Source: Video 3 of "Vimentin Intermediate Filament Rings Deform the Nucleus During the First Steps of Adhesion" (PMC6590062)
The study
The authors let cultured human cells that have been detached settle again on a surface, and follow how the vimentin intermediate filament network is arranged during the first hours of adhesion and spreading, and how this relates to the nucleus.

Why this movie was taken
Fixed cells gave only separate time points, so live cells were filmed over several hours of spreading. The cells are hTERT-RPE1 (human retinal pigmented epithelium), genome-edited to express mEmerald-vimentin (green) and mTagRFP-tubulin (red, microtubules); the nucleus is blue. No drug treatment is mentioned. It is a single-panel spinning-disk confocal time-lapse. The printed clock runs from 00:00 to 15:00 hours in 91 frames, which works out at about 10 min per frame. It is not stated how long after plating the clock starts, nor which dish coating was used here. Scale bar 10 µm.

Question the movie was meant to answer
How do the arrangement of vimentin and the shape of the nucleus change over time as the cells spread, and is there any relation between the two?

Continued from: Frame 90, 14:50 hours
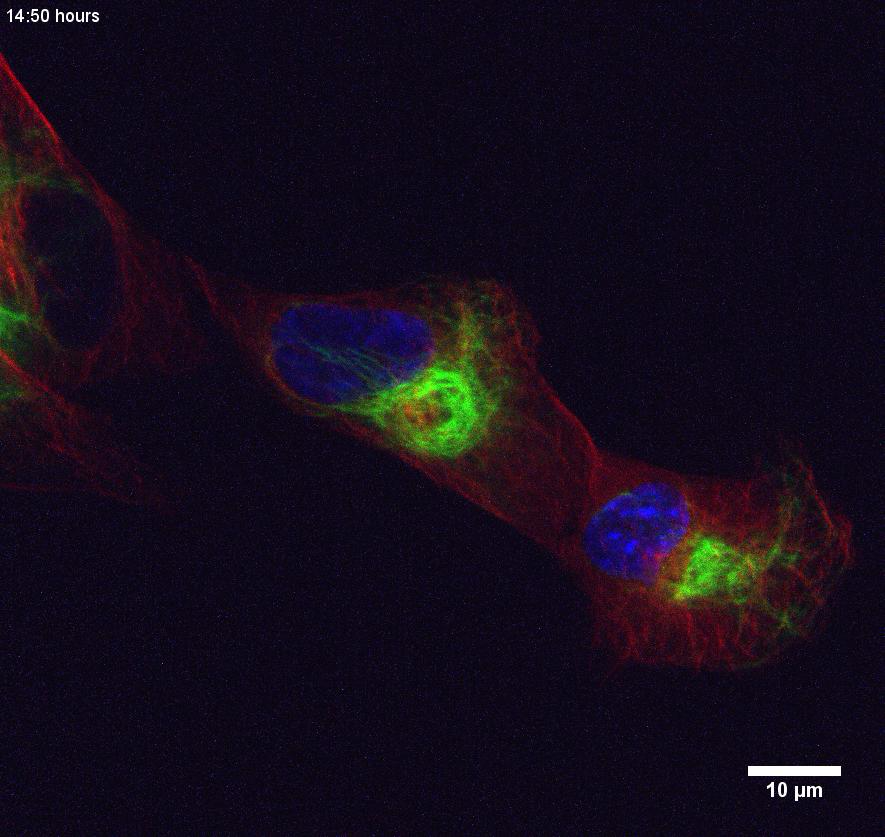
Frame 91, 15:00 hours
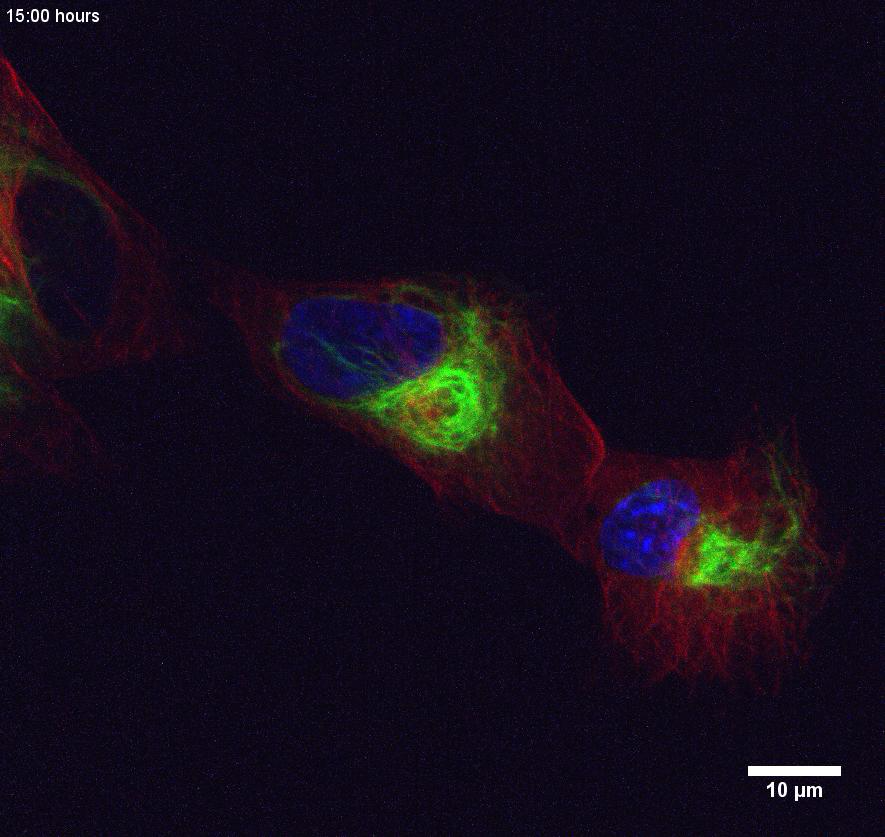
The right-hand cell is changing front again, and its vimentin folds back with it. Its outer edge stops advancing and draws back slightly, while microtubules splay into the lower flank, which gains roughly 2 µm almost without vimentin. The branching front strands collapse into a hook joined to the central mesh. The nuclear corner softens into a flattened side against a tubulin-rich band, with vimentin beyond it, again favouring microtubules or the centrosome as the local shaper.

The middle cell's rear attachment to the leader fades almost to a gap, and the leader withdraws its lower lobe, so the contact is probably failing. Vimentin thickens into the upper lobe and arcs over the near end of the nucleus, while the ring persists. Lengthwise strands still cross that nucleus without a deep cleft.

Across the movie, vimentin and nuclear shape change together most clearly in the middle cell, where the bundle that lay in the nuclear cleft slid off the end of the nucleus between about 08:40 and 10:00 and the deep fold opened. Strands that merely lie over a nucleus left its outline smooth. Timing and place favour an encircling bundle constraining the nucleus, but cause stays unproven without perturbing vimentin.

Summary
Spreading RPE1 cells lay down microtubules first, and vimentin follows, probably along those tracks. At 00:00 microtubules reach the edges of a compact group of three cells while vimentin sits in central knots and a cage. Two of the cells swap places, giving a chain by about 01:20, and vimentin loosens into meshes. Dispersal is reversible: vimentin draws in when a tail recoils (02:30–02:40), compacts into a crescent when an end cell retracts (by 04:30), then spreads again. Protrusions keep switching sides, probably through competition between adhesion and contraction, neither of which is labelled.

The middle cell's nucleus is a single, bent body from the first frame. Vimentin bundles fan across its waist, gather by about 02:00 into a strap, and stay in the cleft until about 08:40. The bundle then slides along the nucleus, opening into a V that is most simply a loop around the smaller lobe, and slips off the nuclear end by 10:00. The cleft falls from about 2.7 µm deep at 09:20 to about 1 µm at 10:00. Thinner strands later leave the same way (11:30–11:40), and by 12:00 the nucleus is a smooth oval beside a vimentin ring around the centrosome. By 15:00 the followers are pulling away from the leader, and their contact is nearly lost.

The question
Yes, there is a relation, though cause is not proven. Vimentin moves from central knots to straps, meshes, bundles and rings, without a fixed one-way sequence. As the cells spread, the nuclei flatten: the middle outline grows from about 90 µm² (01:20) to 143 µm² (12:00), the right-hand one from about 63 to 97 µm². The middle nucleus goes from pinched with a vimentin bundle at its neck (03:20, 08:40) to smooth with vimentin beside it (12:00), and the fold opens as the bundle slides off. Nuclear length stays near 17 µm through the slide, so nuclear stretching does not explain the opening. Three points limit the claim: the nucleus was bent before the strap formed, a shallow notch outlasts the loop, and strands that merely cross a nucleus leave it smooth (09:10, 13:30, 15:00). A two-dimensional view of three touching cells cannot show whether vimentin made the fold, held it, or rested in it.

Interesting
First, a loop of vimentin can apparently slide along a nucleus and release it within about 80 minutes. In breast cancer cells, vimentin also gathers at nuclear concavities, and removing vimentin or its linker plectin restores nuclear shape [PMC11647624]. The slide and the fold's opening are clear here; that the loop closes beneath the nucleus, and what moves it, are guesses. Cutting the loop by laser while imaging in three dimensions would test whether it bears load.

Second, vimentin lags microtubules into new side lobes (04:30, 15:00) but fills a tip aligned with existing bundles quickly (06:10–06:30). Bundle alignment may set how fast it enters; I am moderately sure of the pattern. Inhibiting kinesin-1, or steering protrusions on micropatterns, would separate transport from dragging.

Third, the right-hand nucleus flattens against a tubulin-rich centrosomal band, with vimentin beyond it (14:50–15:00). Microtubules or the centrosome may deform nuclei independently of vimentin. I am fairly unsure, because this view could hide filaments. Brief nocodazole treatment with three-dimensional imaging, in vimentin-null and control cells, would test this.

